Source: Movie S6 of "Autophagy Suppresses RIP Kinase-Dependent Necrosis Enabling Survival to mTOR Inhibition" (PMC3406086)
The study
The authors treat cultured human renal cell carcinoma lines with chloroquine (CQ), which prevents lysosome acidification and so blocks the degradation step of autophagy, with the mTOR inhibitor CCI-779 (temsirolimus), or with both, and follow growth and survival.

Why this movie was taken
It is one of 16 movies comparing two lines, RCC4 and A498, each with or without re-expressed VHL, under four conditions: normal growth, CQ, CCI-779, or both drugs. This one shows RCC4 cells without VHL in 40 µM CQ alone. It is a single greyscale transmitted-light view with no fluorescent marker, taken on an inverted microscope in an environmental chamber. Images were acquired every 10 min for 30 h. The printed text at the top appears to be stage coordinates, not a clock. No scale bar is visible in the frames supplied, and the paper does not state exactly when the drug was added relative to the first frame.

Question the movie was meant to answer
How do the number, shape and behaviour of RCC4 cells lacking VHL change, if at all, over 30 h in chloroquine alone?

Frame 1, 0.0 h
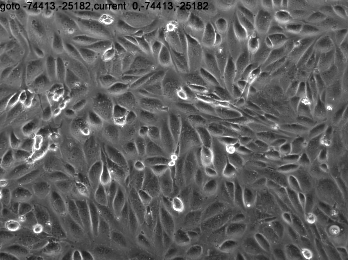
These RCC4 renal carcinoma cells lack VHL, the ubiquitin-ligase subunit that normally marks HIF-α for destruction, so HIF signalling is known to stay on even in ample oxygen. Like other cells, they recycle proteins and worn organelles by autophagy: autophagosomes enclose the cargo and fuse with lysosomes, whose acid hydrolases digest it. Chloroquine is a weak base that becomes trapped in lysosomes and raises their pH, so cargo should accumulate undigested. The movie tests whether these cells can keep growing and surviving with that last step blocked and mTOR left uninhibited.

At the start, the cells form a living, nearly confluent sheet. Most are flat and well attached, ranging from broad polygons to spindles, and in places neighbouring spindles align in streams, as crowded adherent cells often do. Scattered among them are rounded, bright-edged cells, which have lost spread contact and could be dividing or dying; a small touching pair may be recent daughters, but one frame cannot decide. A few irregular, blebbed-looking clusters are more probably dying cells or remnants. Some cells contain fine granules, yet large vacuoles do not dominate the sheet. Because drug timing is uncertain, this is a starting reference rather than a proven untreated state.

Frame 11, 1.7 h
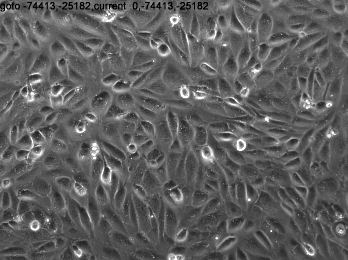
The sheet is still proliferating: several cells complete mitosis in this interval. The small touching pair from the first frame flattens within about half an hour into two neighbouring cells, which resolves the earlier doubt in favour of recent daughters. Nearby, at least three other cells draw in, round up, split into two bright halves and respread as paired small cells, each within roughly an hour. Some daughters look blebbed just after splitting and then flatten, so brief blebbing here need not mean death. Rounding reflects loosened adhesion and cortical actomyosin tension, which give the spindle room; respreading rebuilds adhesions.

Other bright cells stay rounded throughout without dividing; they may be delayed in mitosis, poorly attached or dying. Fine granules look somewhat more evident in flat cells, possibly early swelling of lysosomes loaded with chloroquine, though a focus shift could contribute. Any lysosomal block present has not yet stopped division or broken up the sheet.

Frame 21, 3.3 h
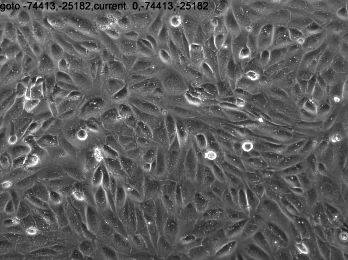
The RCC4 cells keep dividing while their endolysosomal compartment probably swells. Discrete bright granules, many clustered in the cytoplasm beside the nucleus, become more evident in flat cells across the sheet. Their spread through many cells strengthens the earlier suggestion of enlarged lysosomes or autolysosomes: protonated chloroquine draws in water osmotically, and undigested cargo accumulates. Without a marker they could also be other vesicles, and a focus change could add to their contrast.

Mitosis continues. A spindle-shaped cell right of centre splits into a bright pair at 2.0 h and a tapered cell at lower left splits at 2.3 h; both pairs flatten within about half an hour. Contact alone is not division, though: two bright cells amid the aligned spindles are already separate at 1.7 h, drift together by 2.5 h and are flattening by 3.3 h. Another cell rounds within about 20 min and remains round, becoming irregular at its edge, while a neighbour stays round throughout; slow mitosis or early death are both possible. Other bright cells flatten back, so rounding remains largely reversible. The coarse granular cluster persists without respreading, more consistent with a dying cell or remnant. The sheet remains attached, with no widespread death visible.

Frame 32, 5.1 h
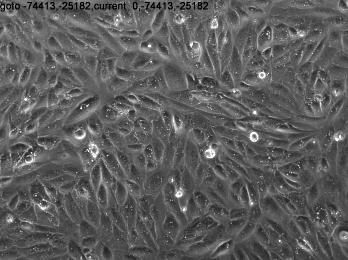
The RCC4 cells are still dividing while vesicle loading deepens, and a few cells look to be failing. Two cells near the radiating spindles round up by 3.6 h. One looks split into a bright pair by 4.0 h, both sites are irregular at 4.3 h, and the rounded forms are gone by 4.8 h, a pace that fits mitosis and respreading. Several bright-edged cells, including a cluster beside a large flat cell, also flatten, so adhesion remains recoverable.

Bright granules are now more numerous across flat cells, and a few cells hold conspicuously coarse ones. This steady increase favours swollen, undegraded endolysosomes over a focus shift, though their identity is unproven.

Another cell shrinks from an irregular form into a small, bright sphere, probably dying. A lower cell rounds and blebs abruptly by 4.8 h; division or death is still open. One cell has stayed round throughout without dividing, suggesting mitotic delay or poor attachment. Losses remain isolated, and the sheet stays intact.

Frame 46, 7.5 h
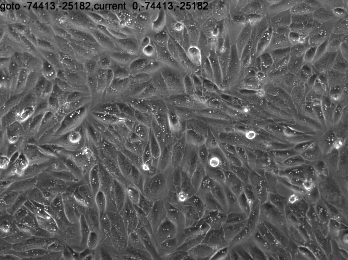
The RCC4 cells now carry heavier, coarser vesicle loads, and rounding is resolved less cleanly than before. Some cells still recover, and at least one still divides. Low in the sheet a cell pulls in by 5.8 h, splits at 6.8 h into two touching bodies, one of them blebbed, and has flattened as neighbours by 7.1 h. Rounding, cleavage and respreading therefore still fit within about an hour and a half, even beside heavily loaded cells. An irregular bright cell beside a persistently round one flattens by 6.0 h and leaves a cluster of coarse granules, so it either respread with its vesicles or collapsed.

Other cells do not recover. Two bright cells near the centre stay round throughout without dividing, consistent with mitotic delay, poor attachment or early death. A small ragged cell below them also fails to respread, which favours death. Between 6.6 and 7.1 h, another shrinks to a compact bright body. At the left edge one cell rounds by 5.8 h and turns ragged, while a vesicle-loaded neighbour draws in beside it, and neither spreads again in this interval.

Coarse vesicles also persist in attached cells, probably swollen endolysosomes, so loading alone does not immediately detach them. The sheet remains nearly confluent.

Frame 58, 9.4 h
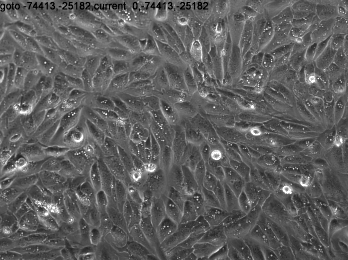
The RCC4 sheet still tolerates its vesicle load, but cells that round up are now slower to recover. Beside the central spindles, the compact bright body becomes a larger touching pair between 8.0 and 8.1 h. The bright area more than doubles within that one interval, and the flat granular cell beside the body vanishes, so a second cell has probably collapsed against the first; cleavage of a shrunken cell would not add that material. The pair is still unspread and granular at 9.4 h, whereas earlier daughters flattened within about an hour. A neighbour rounds by 8.8 h and stays ragged, and the two central round cells still have not divided after more than seven hours, although one is becoming slightly oval. That is far longer than the mitoses seen earlier, so arrest, lost adhesion or slow death are likelier.

The small ragged cell I judged dying loses its rounded form by 8.5 h, leaving granules in a flat area; it may have respread, so that call was too firm. Elsewhere one cell contracts to a bright body, and at lower left a coarse, blebbed cluster appears abruptly by 9.4 h, probably a failing cell. Coarse vesicles fill several attached cells, and no gaps open, so losses remain scattered.

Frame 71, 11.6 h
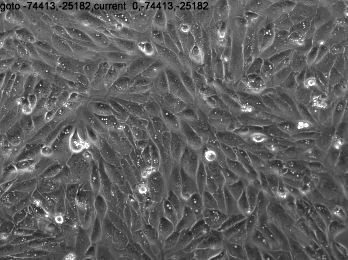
The balance in this RCC4 sheet is tipping from division toward death: several attached cells collapse, and I see no clear mitosis. A spindle below the radiating cells is still flat at 10.1 h, is a blebbed cluster by 10.6 h and a smooth sphere by 10.9 h, then loses brightness. That sequence resembles apoptotic blebbing followed by swelling as the membrane fails, though without a death marker this is inference. Close by, a body that has sat round since the start, lying on or inside a broad teardrop-shaped cell, shrinks at 10.6 h and breaks into blebs by 11.3 h. The lower-left cluster condenses into a compact body and never respreads, supporting my earlier call of failure.

Blebbed clusters also appear on the right by 10.6 and 10.9 h and persist beyond the brief blebbing of earlier daughters. The central pair remains unspread, consistent with two dying cells. One long-rounded cell stays round. The other dims between 9.8 and 10.4 h as a spindle-shaped outline closes around it, so a flat neighbour may be covering or engulfing it; partial respreading is the alternative.

Chloroquine-induced lysosomal damage or lost recycling could contribute, but many vesicle-loaded cells stay attached and the sheet remains largely continuous.

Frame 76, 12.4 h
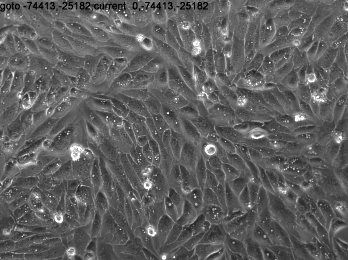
The RCC4 cells keep dying one at a time, and each collapse is quick compared with the hours of vesicle loading before it. Below the radiating spindles, a teardrop-shaped cell beside earlier blebs loses its smooth outline by 11.8 h, is a coarse blebbed mass by 12.1 h and then contracts. Near the upper spindles, a pear-shaped cell that was still partly attached pulls in by 12.1 h and is two touching bright bodies by 12.4 h. Division is possible, but its ragged edge beforehand makes fragmentation at least as likely. Rapid actomyosin-driven blebbing would fit apoptosis, though caspase activity is not measured.

A cell in the lower sheet also rounds by 12.1 h and stays irregular, too recently to judge. The blebbed cluster right of centre becomes more compact without respreading, which favours death, while the long-rounded central cell still neither divides nor breaks up. Neighbours remain attached with vesicles inside, so chloroquine's toxicity is uneven across the sheet, perhaps reflecting differences in lysosomal damage or cell-cycle stage.

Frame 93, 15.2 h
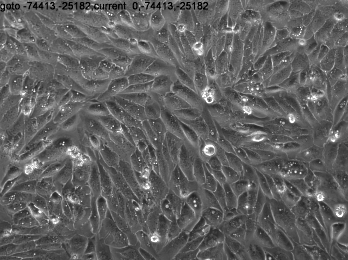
The RCC4 cells keep dying singly, and several rounded cells whose fate was open still fail to respread. The upper pair stays blebbed beyond 14 h and shrinks to one compact body by 15.2 h, making fragmentation likelier than division. The rounded lower-sheet cell also remains bright and irregular after about three hours.

New failures follow the same fast course. Beside the central spindles, bright bodies emerge by 12.9 h and form a coarse blebbed mass by 14.3 h, while clusters appear at left and right by 13.9 h and persist. The lower-left compact body enlarges by 13.4 h, then collapses to granules by 13.9 h, probably membrane rupture after apoptosis, though respreading cannot be excluded.

One flat cell on the right keeps large vesicles clustered inside a clear outline, so swollen endolysosomes alone do not force detachment. The long-rounded central cell stays intact. Neighbours still cover the substrate, and I see no clear completed mitosis.

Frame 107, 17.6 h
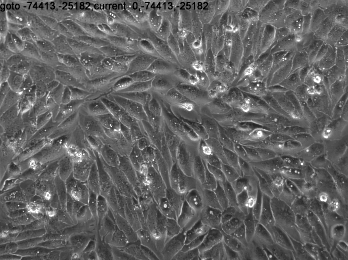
The RCC4 cells are dying at more sites, and both long-rounded cells finally settle their fate without dividing. The central one, round since about 1.8 h, is still an intact smooth sphere at 16.7 h but a shrunken, blebbed body by 16.9 h, roughly 15 h after it rounded, and it compacts further by 17.6 h. The other, enclosed for hours within a spindle-shaped outline, condenses between 16.4 and 16.7 h to a small, bright, smooth body that stays inside that outline. Prolonged mitotic arrest or loss of adhesion could precede the first death, and engulfment by a neighbour the second; none of these is proven.

Around the central spindles, new blebbed clusters appear at 16.1, 16.4 and 16.7 h, and another by 17.6 h; others arise at lower right and lower left by 17.2 h. Their abrupt onset fits apoptotic contraction. The older central mass breaks up from 16.1 h into dim granules, while a compact body to its right collapses by 15.6 h and one low in the sheet fades by 16.1 h, probably through secondary membrane rupture.

The clustering could reflect local stress or chance. Attached neighbours still cover most of the substrate, and I see no clear completed mitosis.

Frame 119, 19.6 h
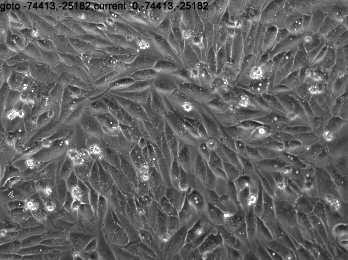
The RCC4 cells now show both ends of the death process: fresh collapses continue while older bodies burst. Below the central spindles, a compact irregular body swells into a smooth sphere by 17.9 h, then is a pale ghost holding a few granules by 18.2 h. A second body among the upper spindles rounds smoothly by 18.2 h, stays bright to 18.9 h and fades by 19.2 h. Swelling followed by abrupt loss of refractility fits secondary necrosis: the membrane fails, water enters and cytoplasm leaks out. This strengthens my earlier reading of fading bodies as ruptured rather than respread.

New failures still begin abruptly. An attached oval cell at upper left is flat at 18.6 h, bright and blebbed by 18.9 h, then clustered fragments. A cell at lower left collapses over the same interval, and another on the far left by 18.6 h. Neither respreads.

Vesicle-loaded neighbours still cover most of the substrate, and I see no clear completed mitosis, so losses are probably not being replaced.

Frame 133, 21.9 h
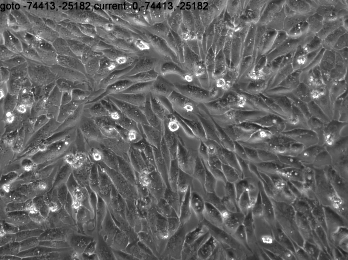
The RCC4 cells are dying in a quicker run around the central spindles, and the sheet is starting to thin there. A large spindle flat at 19.9 h is a bright, blebbed mass by 20.4 h, then tightens into a smoother sphere by 21.9 h without dividing. It leaves smooth, apparently bare substrate beside it. To its left, one cell rounds at 20.4 h and is bright by 20.7 h, and another below follows by 21.5 h. Among the upper spindles, a cell collapses by 21.0 h and compacts by 21.5 h, exposing a second clear patch, while granular cells nearby condense into two bodies. Another collapse at lower right by 21.9 h also leaves open space.

This fast detachment and contraction fits apoptosis, with lysosomal leakage or failed recycling as possible triggers. A bright body low in the sheet fades by 20.7 h, probably through rupture. Neighbours border these gaps without closing them yet, and I see no clear completed mitosis, although vesicle-loaded cells still cover most of the substrate.

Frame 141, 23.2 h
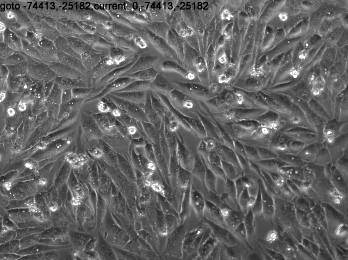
The RCC4 cells are now dying at many sites within about an hour, so loss is speeding up across the sheet. The spindle that collapsed near the centre by 20.4 h stays a bright sphere to 22.4 h, then is a dim, granular ghost by 22.5 h. That puts roughly two hours between contraction and probable membrane rupture. A second sphere, left of centre, fades similarly by about 22.7 h.

New collapses outnumber these ruptures. A cell on the right is blebbed by 22.0 h, and others are bright at upper right by 22.4 h. Among the upper spindles, one cell retracts into a teardrop by 22.7 h and is compact by 23.0 h; another rounds above it. More contract below the centre and at left by 23.2 h. Apoptosis remains the likeliest route, and a shared threshold of lysosomal damage could explain the clustering in time.

Neighbours have not closed the central gap, and I see no clear completed mitosis. Many vesicle-loaded cells nevertheless remain attached.

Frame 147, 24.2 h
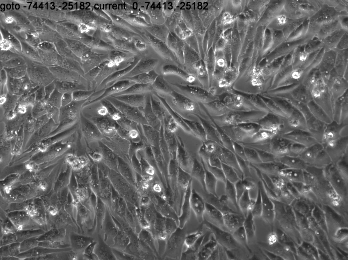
The RCC4 cells are now passing through the late stage of death about as often as they enter it. A compact body among the upper-left spindles turns into a dim, granular ghost by 23.4 h, and a smooth sphere on the left follows by 23.9 h. Bodies near the centre and low in the sheet also lose brightness, probably as membranes fail and contents leak out.

New collapses stay abrupt. A cell at upper left becomes bright by 23.4 h and then blebs, another at the left edge is a blebbed mass by 24.0 h, and cells beside a granular cluster among the upper-right spindles retract by 24.0 h, leaving apparently bare substrate. Older masses left of and below the centre tighten into smoother spheres without respreading, consistent with the contraction phase before rupture.

Neighbours have not closed the central gap, and I see no clear completed mitosis. Many vesicle-loaded cells remain spread, so sensitivity to chloroquine still differs from cell to cell.

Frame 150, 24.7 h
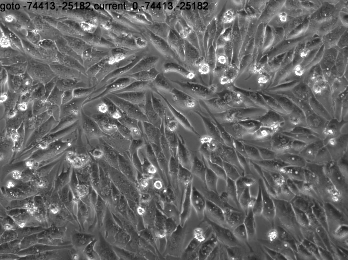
The RCC4 cells bordering the central gap are now dying too, so the gap widens rather than being closed. A spindle along its edge is flat at 24.2 h and a bright, blebbed mass by 24.4 h. It then shrinks beside an older dim body, leaving another strip of apparently bare substrate. Within one 10 min interval the cell has lost its adhesions and contracted, which again fits apoptotic actomyosin contraction; lost neighbour contacts could add to its stress, though that is a guess.

Others collapse just as fast. A cell low in the sheet is blebbed by 24.4 h and a compact ring-edged sphere by 24.5 h, an already retracted cell at the bottom becomes a coarse blebbed mass, and one among the upper spindles rounds by 24.5 h, then blebs. One more fails at lower left.

The tightened sphere left of centre stays bright to 24.5 h and is a dim granular ghost by 24.7 h, probably through membrane rupture. I see no clear completed mitosis.

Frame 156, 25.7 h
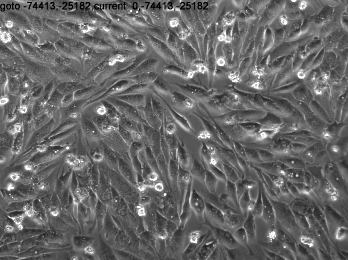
The RCC4 cells are still collapsing faster than survivors can fill the space, and a vesicle-loaded cell now shows the step from attached to detached. Among the upper spindles, a granular cell stays spread beside a bright body to 25.4 h, then contracts into a coarse blebbed mass by 25.5 h and a smaller cluster by 25.7 h. It leaves open substrate beside an existing gap. A long period of loading followed by contraction within 10–20 min suggests a threshold, perhaps lysosomal leakage triggering apoptosis, though neither is measured.

Other cells fail similarly: one at the top is bright by 25.0 h, a retracted neighbour above the smooth sphere becomes a blebbed pair by 25.2 h, and more collapse at lower left and lower right by 25.4–25.5 h. One below the central gap follows by 25.7 h. Meanwhile a body left of centre loses brightness by about 25.0 h, probably through rupture. The central gap remains open, and I see no clear completed mitosis.

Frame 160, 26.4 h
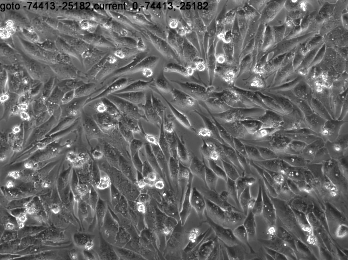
The RCC4 cells keep crossing abruptly from attached to dying, and each loss opens the sheet further. Left of the central gap, a granular cell is still spread at 26.2 h, but by 26.4 h it is a bright, tapered body with a thin tail still anchored, beside newly exposed substrate. The tail is probably a retraction fibre: actomyosin tension pulls the cell in faster than its last adhesions release. Above the radiating spindles, another cell is bright by 26.0 h and then blebs, and a third, to the lower left, goes from bright edges at 26.0 h to a blebbed mass by 26.2 h and a tighter one by 26.4 h. All three fit apoptotic contraction, with lysosomal damage a possible trigger.

Older deaths advance too: a blebbed body among the upper spindles rounds into a smoother sphere, while two on the upper right lose brightness by 26.4 h, probably through rupture. I see no completed mitosis or gap closure, though many vesicle-loaded cells remain spread.

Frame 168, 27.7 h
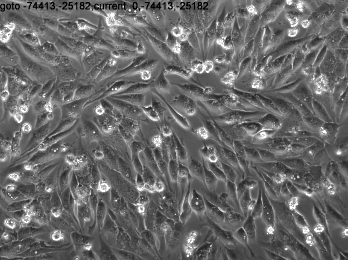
The RCC4 cells keep detaching one by one, and those that still bridge open substrate are now among the losses. Among the upper spindles, a long, thin cell is stretched taut to 27.0 h, then is a bright body against an older sphere by 27.2 h, its former place bare. This touching pair therefore comes from collapse beside a dying neighbour, not division. The speed suggests that actomyosin tension pulled the cell in once its remaining adhesions failed.

The tapered cell left of the central gap loses its tail, blebs by 26.5 h, rounds by 26.9 h and is ragged again by 27.7 h, consistent with continuing apoptotic blebbing. Above the gap a flat cell retracts by 27.7 h, and others collapse at the top, lower left and lower right. A bright sphere near the upper spindles dims by 27.5 h, probably through membrane rupture.

I see no completed mitosis or gap closure. Many spread cells still carry vesicles, so chloroquine has thinned the sheet without killing it uniformly.

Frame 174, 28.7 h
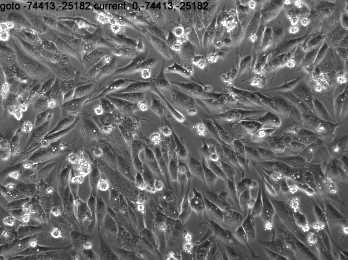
The RCC4 cells retracting around the central gap complete their collapse, and a heavily vesicle-loaded cell now detaches within a single 10 min interval. The flat cell pulling in above the gap at 27.7 h is a bright, blebbed body by 27.8 h and never respreads; fine strands across the bare substrate nearby are probably retraction fibres left by lost cells. At lower left, a broad granular cell beside an older cluster joins it in one large blebbed mass by 27.8 h, baring the substrate below. This again fits a threshold for apoptotic contraction after long loading.

A spindle bordering the gap draws into a club shape but stays attached, so its fate is open. Among the upper spindles, one cell blebs by 28.2 h, another rounds by 28.3 h, and two more fail on the right by 28.7 h. A blebbed body there dims to granules by 28.2 h, probably through rupture. I see no clear completed mitosis or gap closure, though many cells remain spread.

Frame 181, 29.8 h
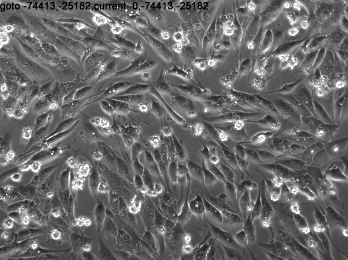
The RCC4 cells end the recording still dying asynchronously, with no clear mitosis to replace them and bare substrate spreading. Beneath the large lower-left cluster, slender cells that still bridged the gap at 29.0 h retract by 29.2 h and are a compact blebbed body by 29.5 h. Above it, a vesicle-loaded cell beside a dying sphere contracts by 29.5 h, then tightens. Others collapse right of the central gap by 29.0 h and farther right by 29.7 h. All still fit apoptotic contraction, unproven without a death marker.

Older bodies move on to probable membrane rupture: the sphere above the cluster dims by 29.2 h, and those beside the cluster and near the upper spindles by 29.7 h. The club-shaped spindle re-extends and stays attached, so retraction remains reversible in some cells.

Over 30 h, early divisions give way to vesicle loading and accelerating death, plausibly from failed lysosomal degradation, yet many spread cells persist. Without an untreated comparison, this movie alone cannot assign the deaths to chloroquine.

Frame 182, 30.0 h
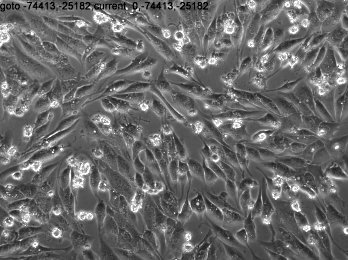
The RCC4 cells make no new collective response in the last 10 min; the existing deaths simply advance a little. A bright body at the bottom of the sheet, below the lower-left gap, loses its refractility and becomes dim and granular, probably as its membrane fails. The blebbed pair at the foot of that gap shifts slightly into the open space while a thin strand still reaches it, so these dying cells are probably held only by residual attachments. Bodies near the left edge change outline, consistent with continuing blebbing.

Right of the central gap, one bright body disappears and another appears close by. A loose cell may have moved, or one may have dimmed as another rounded; 10 min between frames cannot separate these.

The large cluster neither respreads nor disperses, and bordering cells have not filled the bare substrate. Many vesicle-loaded cells remain spread, and I see no completed mitosis, so the population ends thinned but partly surviving.

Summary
RCC4 cells without VHL normally recycle cargo by delivering autophagosomes to acidic lysosomes; chloroquine is known to raise lysosomal pH and stall that digestion. At 0 h the cells form a nearly confluent, attached sheet. Until about 7 h several round up, divide and respread, usually within one to one and a half hours; the last clear division is at 6.8 h. From 1.7 h, refractile vesicles become more evident; bright puncta rise about 1.6-fold by 8–10 h and then level off. They are coarse in many attached cells, probably swollen endolysosomes holding undigested material.

After that I find no completed mitosis. From about 10 h single cells abruptly retract, bleb and condense, resembling apoptosis. Some later swell or dim into granular ghosts, probably through membrane rupture; one tracked cell took about two hours from collapse to ghost. Large bright bodies number about 22 at 9 h, 40 at 20 h and nearly 80 by 29–30 h, so death builds gradually and then steepens, opening gaps around the central spindles and later at lower left. Neighbours do not close these gaps. At 30 h many vesicle-loaded cells remain spread.

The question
This movie answers it partly. The number of attached cells falls, most clearly between 19.6 and 30.0 h, although I counted bright bodies, not attached cells. Shape changes from closely packed polygons and spindles (0.0 h) to vesicle-loaded flat cells (9.4 h), then to a mixture of stretched survivors and blebbed or rounded bodies beside bare substrate (25.7 and 30.0 h). Behaviour shifts from division and reversible rounding to collapse without respreading.

The companion movies sharpen this. Untreated RCC4 sheets, with or without VHL, stay confluent and keep dividing past 15 h, and to at least 22 h without VHL. VHL-expressing cells in the same chloroquine also gain granules, but their bright bodies fall from about 24 to 8 and the sheet stays largely continuous. Vesicle loading thus tracks the drug, while widespread death appears here only with chloroquine plus VHL loss. VHL-deficient renal cancers are reported to run higher autophagy (PMC10943020), which could make them depend on lysosomes, but these are single fields that differ in density and contrast, drug timing is uncertain, and neither autophagy nor the death pathway is labelled.

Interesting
First, vesicle loading precedes most deaths by hours, yet individual cells collapse within 10–20 min, and similarly loaded neighbours survive. This could mean a threshold such as lysosomal leakage, which chloroquine causes in lung cancer cells, with cathepsin release (PMC5612465). I am confident of the delay, less so of the cause. Galectin-3 puncta, a caspase reporter and LysoTracker, followed in single cells, would test it.

Second, a central cell stayed round for about 15 h (1.8–16.7 h) without dividing, then blebbed within 10 min. With no mitoses after 6.8 h, this could reflect mitotic arrest, though poor attachment fits too. A second long-rounded cell became enclosed by a spindle-shaped outline at about 10 h and condensed inside it by 16.7 h, which may be a cell-in-cell event. Confidence is low; histone-H2B, FUCCI and a membrane label would separate them.

Third, deaths cluster around the central spindles, and bordering cells often stretch or die rather than fill the space. Local stress or impaired migration could explain this, but chance might produce the clustering. Confidence is moderate for poor filling, low for clustering. Spatial statistics on death positions, and wound closure with and without chloroquine, would test both.

